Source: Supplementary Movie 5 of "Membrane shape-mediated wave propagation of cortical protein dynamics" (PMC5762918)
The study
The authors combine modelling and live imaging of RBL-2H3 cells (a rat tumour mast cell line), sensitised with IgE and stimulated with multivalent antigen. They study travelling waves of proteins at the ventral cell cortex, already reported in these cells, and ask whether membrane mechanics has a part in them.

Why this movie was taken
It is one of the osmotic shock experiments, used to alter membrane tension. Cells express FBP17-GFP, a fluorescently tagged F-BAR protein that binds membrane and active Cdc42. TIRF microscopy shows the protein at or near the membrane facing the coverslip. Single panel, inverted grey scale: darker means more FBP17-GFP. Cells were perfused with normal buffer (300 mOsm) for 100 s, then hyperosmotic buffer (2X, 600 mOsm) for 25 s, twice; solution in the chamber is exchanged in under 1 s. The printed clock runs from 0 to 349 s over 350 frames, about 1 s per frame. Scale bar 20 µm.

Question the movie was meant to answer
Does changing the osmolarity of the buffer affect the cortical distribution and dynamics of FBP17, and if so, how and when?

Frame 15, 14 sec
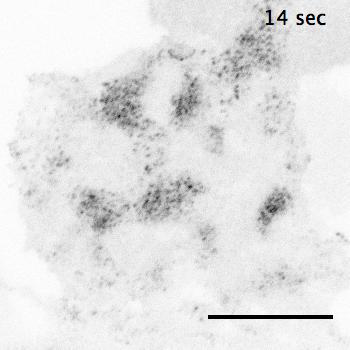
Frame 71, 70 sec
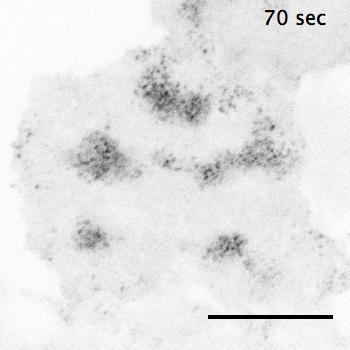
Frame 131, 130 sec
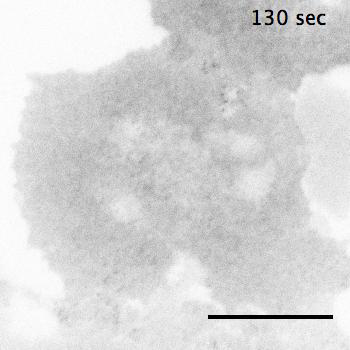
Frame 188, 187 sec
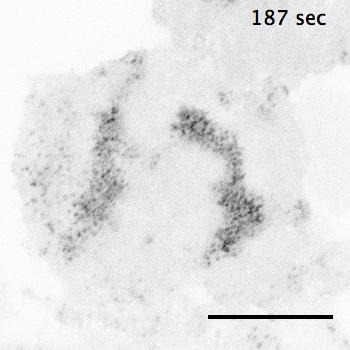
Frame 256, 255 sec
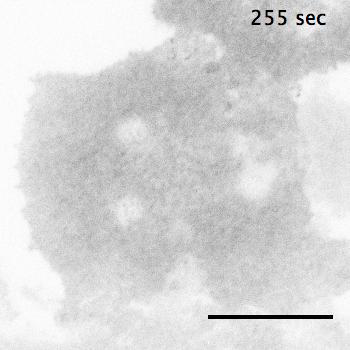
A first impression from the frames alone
Both washouts reset the cortex: one favoured site fires first, most of the cell follows nearly together, leaving a ring at the margin. Seen: the first clusters after each shock arise at nearly the same mid-cell site, and within about 8 s clusters cover much of the cell before a marginal ring remains. On the kymograph line the first new band arrives about 8-10 s after refilling both times and is nearly vertical, meaning almost simultaneous. Inference: the silent interval lets inhibitors decay everywhere, so the cell restarts as a phase-reset excitable or oscillatory medium; the repeated order points to a fixed map of local excitability.

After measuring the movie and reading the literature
Cortical waves restart from the same spot twice
In one mast cell, after each of two salt-shock pauses, protein waves on its underside restarted from nearly the same spot and crossed most of the cell within about ten seconds; why that spot leads is untested.

The evidence is two hypertonic washouts in one cell, and the one other osmotic movie does not repeat the result. In its core, two recoveries from hypotonic shock share no more early sites than chance (10 blocks against 10.3). That is another cell and the opposite shock, so it limits the claim rather than refuting it.

In the main movie, hypertonic buffer replaces the travelling FBP17 waves with haze, which the paper attributes to cell shrinkage, and pale holes. When buffer returns, the holes fill and within about a second puncta appear left of mid-cell, at frames 132 and 257. In 2 of 2 washouts the first patch lies in the same place, about a micrometre apart, and the earliest tenth of the cortex overlaps 53 blocks against 15 expected.

The order is similar too. Restart maps correlate at 0.58, while ordinary stretches give a median of 0.12 and never exceed 0.37. Part of this is visibility, since dim regions cross a threshold late. In the core, scaled to each place's own peak, 0.40 remains, above the 97.5th percentile of its null (0.25) but not its maximum (0.47). I read a repeated bias, not a fixed sequence.

"Nearly together" needs softening. Onset is about twice as tight as usual, but activity spreads from the seed at 1.4-1.8 µm/s while other foci join. The marginal ring is strong after the first shock and barely above ordinary after the second.

A partial phase reset is the best reading. When a place last fired scarcely predicts its restart, and the recoveries resemble each other for about 16 s. Against it, the pre-shock patterns also match above the null 12-14 frames earlier, and similarity recurs later in the recovery. A permanent map of excitability is weaker still: ordinary onset order barely resembles the restart order, and the seed zone is not favoured between the shocks.

Cause is untested. The seed lies between two holes that both shocks open in the same places, so membrane bending on refilling is a serious rival, although hole distance predicts restart poorly. Inhibitor decay was not imaged.

The paper plots recovery on one line and describes epicentre re-firing for running waves. Restart at single sites is known in recovering Dictyostelium. What remains is the repeat of site and order in this one cell, suggestive until many shocks per cell are mapped with membrane height.

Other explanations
1. Repeated mechanical geometry (about 35%; may overlap with the main reading). Both shocks raise pale holes in the same places (haze maps correlate at 0.91; five and four holes, the two right-hand ones merging in shock 2), and the seed lies between two left-hand holes. Refilling could bend the same membrane twice. Against: hole distance predicts restart weakly or not at all (half-peak 0.08 and 0.26; absolute -0.03 and 0.21), and 0.30-0.32 of the map correlation remains after haze, hole distance and amplitude are removed. Membrane height was not imaged, so this is not excluded.

2. Visibility or swelling order (about 10%). Amplitude correlates with restart time at about -0.5 and explains part of the 0.58; haze does so at -0.26 and -0.39. Half-peak time keeps 0.40. Haze-fall time does not predict restart (0.09, -0.09), but that measure is confounded by arriving puncta.

3. Coincidence, including similar wave phase before the shocks (about 5-10%). With one map pair and a half-peak null maximum of 0.47, chance is unlikely but not excluded; pre-shock patterns match 12-14 frames early.

4. Perfusion direction (<3%). Flow of 12.5 mm/s crosses 50 µm in about 4 ms; the restart begins mid-cell.

5. Copied frames: no sign; the two recoveries differ in detail.

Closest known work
Nearest: PMC5762918 (source, opened): same movie, reversible arrest, and repeated firing at an epicentre in running waves and model. What is left as new: after 2 of 2 washouts in one cell, the same first site and a similar restart map.

PMC3199247 (opened, passages): Dictyostelium recovering from latrunculin start actin waves at single sites from spontaneous fluctuations, spreading over the attached surface. Same: local restart and spread. Different: drug, slower, no repeat of the same cell's site in the passages read.

PMC11378572 (opened, passages): mast-cell waves resume after cytochalasin release; Arp2/3 puncta are nearly uniform except at the edge. Different: hours of recovery, no restart map in the passages read.

PMC5904302 (opened, passages): review; coupled-oscillator and excitable frames.

PMC7140849 (opened, passages): theory of curvature-sensitive actin waves on a substrate; relevant to the geometric rival.

PMC8479871 and PMC12864879 (abstracts in search only, not opened): curvature guides waves; curvature starts Cdc42-FBP17-N-WASP clusters.

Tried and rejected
Strict simultaneity (spread at 1.4-1.8 µm/s). Perfusion order. Longest-rested site first (wrong sign, weak). Hole distance as sole predictor. Unique pacemaker: a crude count put the seed in the top 3%; the stricter test made it a broad hot zone, absent between shocks. The phase order parameter at washout, discarded because the filter mixes in the silent interval. Replication in Movie 4, lost once margins were removed. The neighbouring cell at upper right was not analysed.

